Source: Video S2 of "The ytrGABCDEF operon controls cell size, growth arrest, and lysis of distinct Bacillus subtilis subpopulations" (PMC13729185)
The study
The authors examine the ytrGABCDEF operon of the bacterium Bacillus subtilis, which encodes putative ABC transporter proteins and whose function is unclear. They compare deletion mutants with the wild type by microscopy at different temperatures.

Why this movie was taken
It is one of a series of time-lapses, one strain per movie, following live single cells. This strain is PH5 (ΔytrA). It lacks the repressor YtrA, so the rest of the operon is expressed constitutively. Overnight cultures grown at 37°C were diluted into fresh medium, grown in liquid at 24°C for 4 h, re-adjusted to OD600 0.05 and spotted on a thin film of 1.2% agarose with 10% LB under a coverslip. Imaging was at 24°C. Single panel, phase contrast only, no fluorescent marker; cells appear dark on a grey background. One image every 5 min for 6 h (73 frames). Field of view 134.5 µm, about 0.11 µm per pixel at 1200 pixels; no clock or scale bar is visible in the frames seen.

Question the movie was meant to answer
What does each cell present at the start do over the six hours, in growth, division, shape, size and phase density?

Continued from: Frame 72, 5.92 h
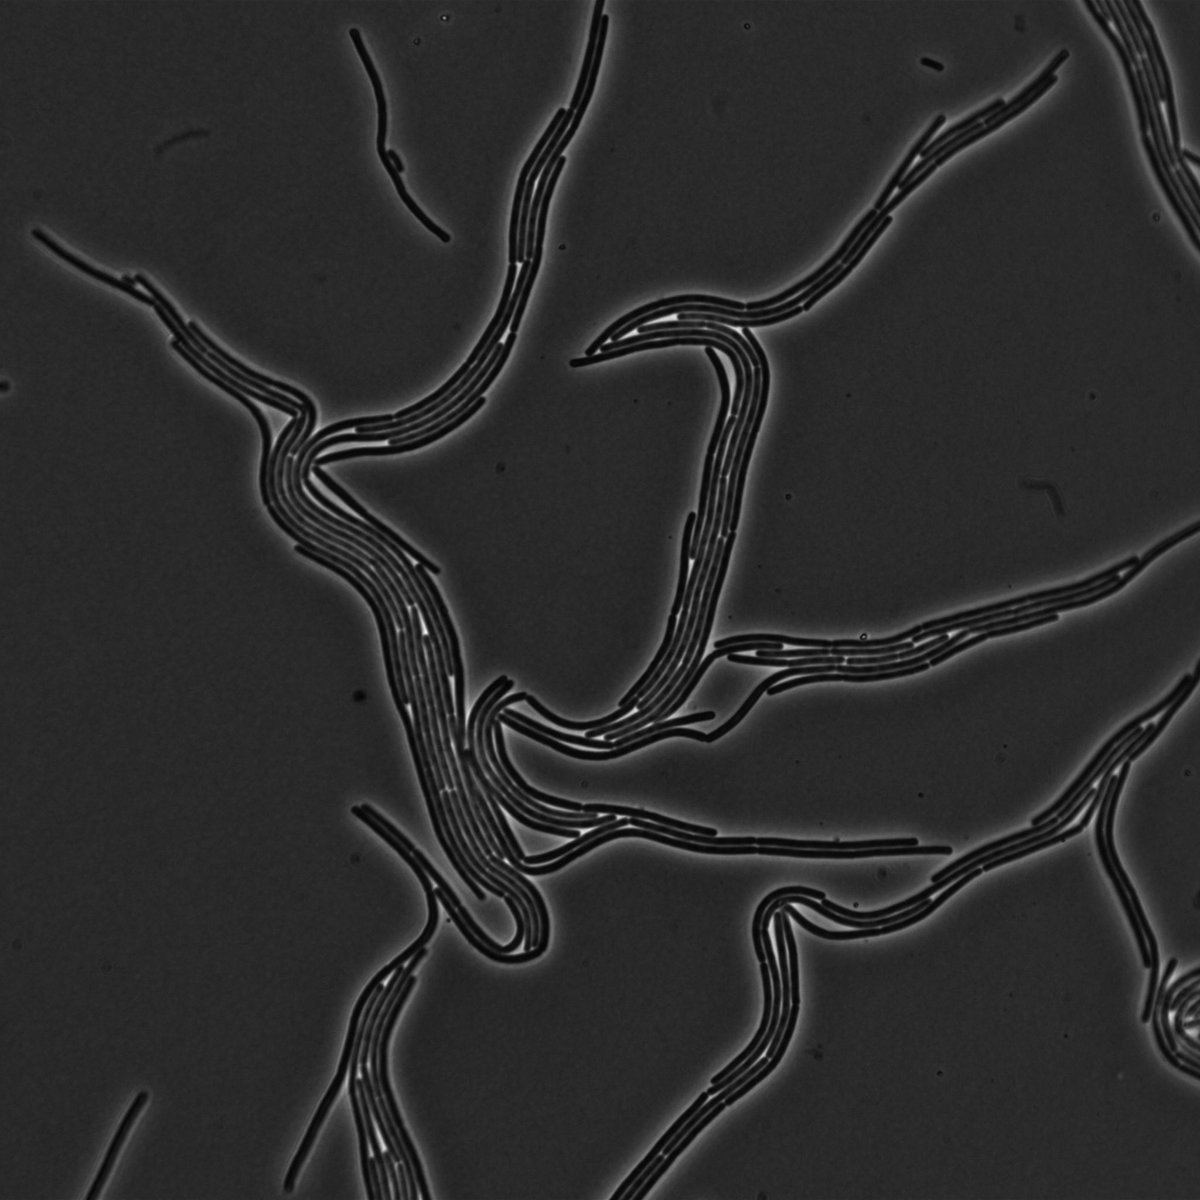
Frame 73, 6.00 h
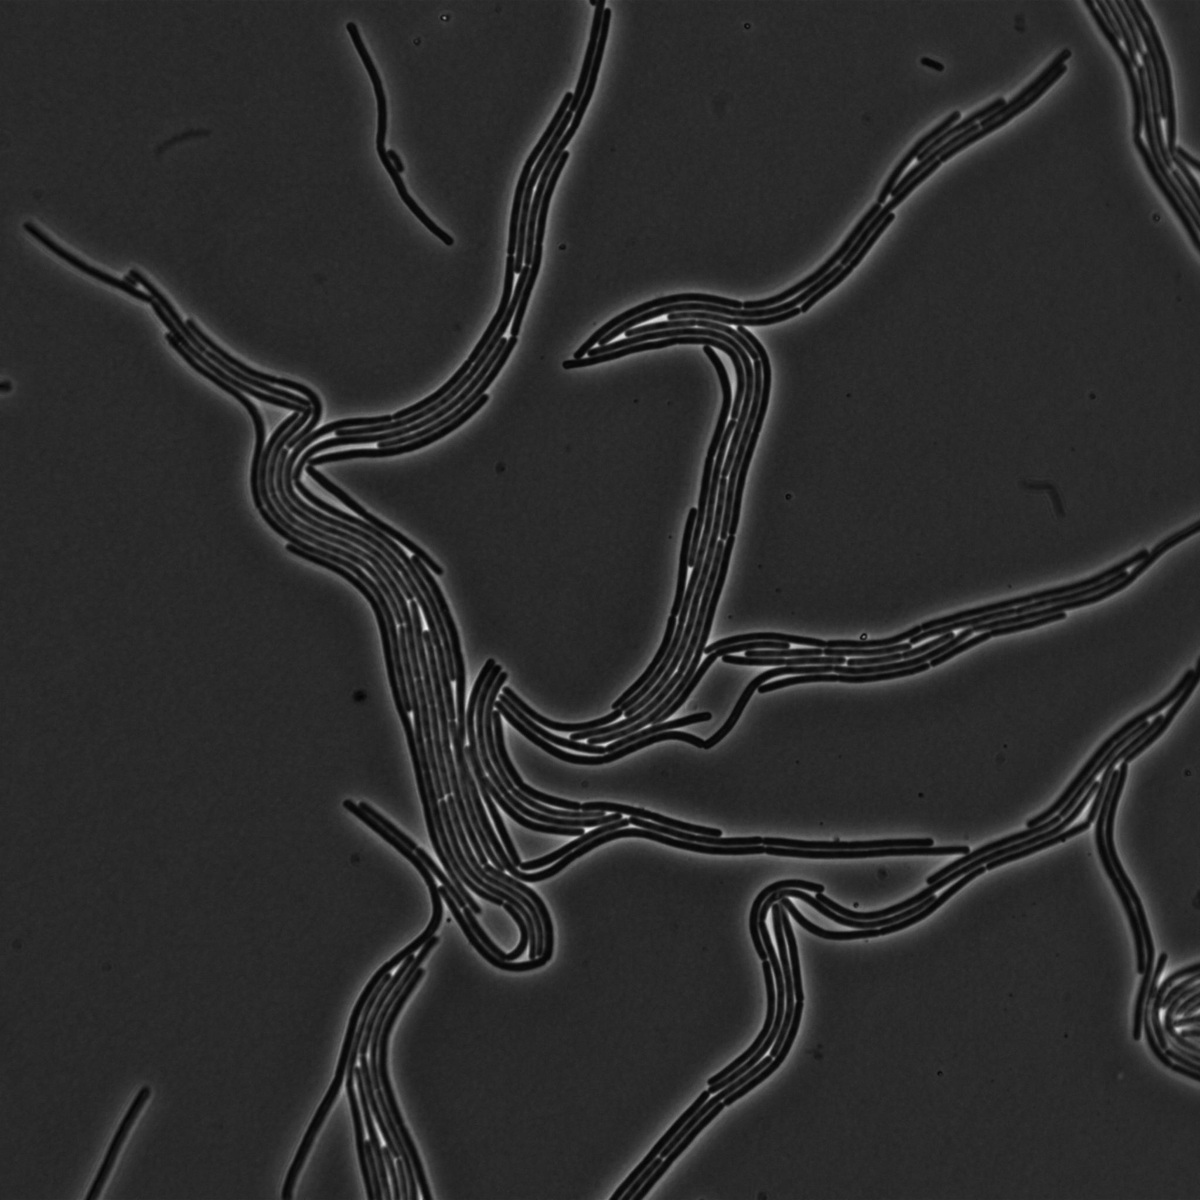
Growth continues to the last frame, and the sharp corner in the central chain's lower end has now failed: the two cells hinged there have come apart within 5 min. Their poles are offset, which supports reading that notch as a septum, probably thinned by autolysins and then broken under compression. In the upper-right chain, the splayed pole has swung back alongside its neighbours. The left cluster's inner tip advanced almost 2 µm, narrowing its U-fold, and the free arm of the former hinged chain lengthened about 2 µm to touch the lower-right chain.

The doublet's growing lineage lengthened slightly again, to about 28 µm, too short an interval to time its doubling.

Over six hours, growing cells formed long, dark, near-constant-width lineages that divided without visible lysis. The arrested rod lysed, while the doublet's second cell and the short bodies stayed inert.

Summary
*B. subtilis* rods lengthen by inserting wall along the cylinder, divide at septa, and stay chained until autolysins split the septal wall. In this ΔytrA strain, expected to express the rest of *ytr* constitutively, most cells did this for all six hours at 24°C. Most lineages doubled in about 75 to 100 min at first and about 55 to 75 min by 3 to 4 h, staying dark at near-constant width, as if recovering from a lag. From about 1.0 h septal links gave way, and freed poles slid past each other into parallel bundles. One lineage separated late, reaching about 50 µm as a hinged chain at 3.0 h before coming apart. From about 4.0 h chains met neighbours, and continued growth folded them or broke their links, through 6.00 h. A few cells behaved differently: a curved rod that never grew lysed between 3.17 and 3.25 h, one small doublet grew in only one cell, and the shortest bodies stayed inert.

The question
Seven starting objects (five single rods or chains of ordinary appearance, the overlapping pair, and the long lower chain) grew and divided without visible lysis. One doublet cell grew after a delay, then doubled steadily in about 75 min, while its sister did not. The curved rod arrested, then paled and kept its outline; it is the only lysis seen, because the pale bent outline present throughout is a mark in the optics that the wild-type movie shares. The short bodies never grew while traceable. The movie answers growth, gross shape and phase density clearly: compare 0.00, 2.25, 4.50 and 6.00 h, with 3.17 to 3.25 h for lysis. It answers division and size only partly, because phase contrast hides uncleaved septa, small width changes are unresolved, and lineages overlap or leave view. In the wild-type movie of the series, most lineages that could be measured doubled in roughly 55 to 80 min over the first 1.5 h, somewhat faster than the roughly 65 to 100 min here. One field of each cannot show that losing YtrA is the cause.

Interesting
First, one ordinary rod, the widest at about 0.9 µm and the fastest growing by 3 h, became a long, late-separating chain while similar neighbours cleaved early. The wild-type movie also holds a chain that stays uncut to roughly 40 µm at 3.0 h, so this is not peculiar to ΔytrA. It could reflect the known switch between chained and separated states, in which SigD drives autolysin expression [PMC13277317], or late septation. The difference is clear, the cause a guess. A membrane stain plus a SigD-dependent reporter, in mutant and wild type, would test it.

Second, the doublet's sisters had opposite fates: one lengthened slowly until about 2.25 h, then grew to about 28 µm, while the other stayed dark and inert at about 2.6 µm. In other work, strains overexpressing *ytr* contain a subpopulation of non-growing cells, shorter and narrower than normal, most evident after a shift from 37°C to 24°C; in ΔytrA these did not lyse [PMC13729164]. The inert sister and short bodies match that in length, lack of growth and lack of lysis. The measurable short bodies are not visibly narrower than their neighbours, however, and the cell that lysed was of normal length. I am confident of the asymmetry, but the match is tentative. Counting short, non-growing cells in many fields of mutant and wild type, with a membrane stain for width and propidium iodide for death, would test it.

Third, bent cells straightened when links failed (5.25 to 5.33 h), so much of their bending was probably elastic, and compression may hasten separation. Straightening was seen; hastening is speculative. Comparing separation times in microchannels of different confinement, with and without the autolysin LytF, would test it.

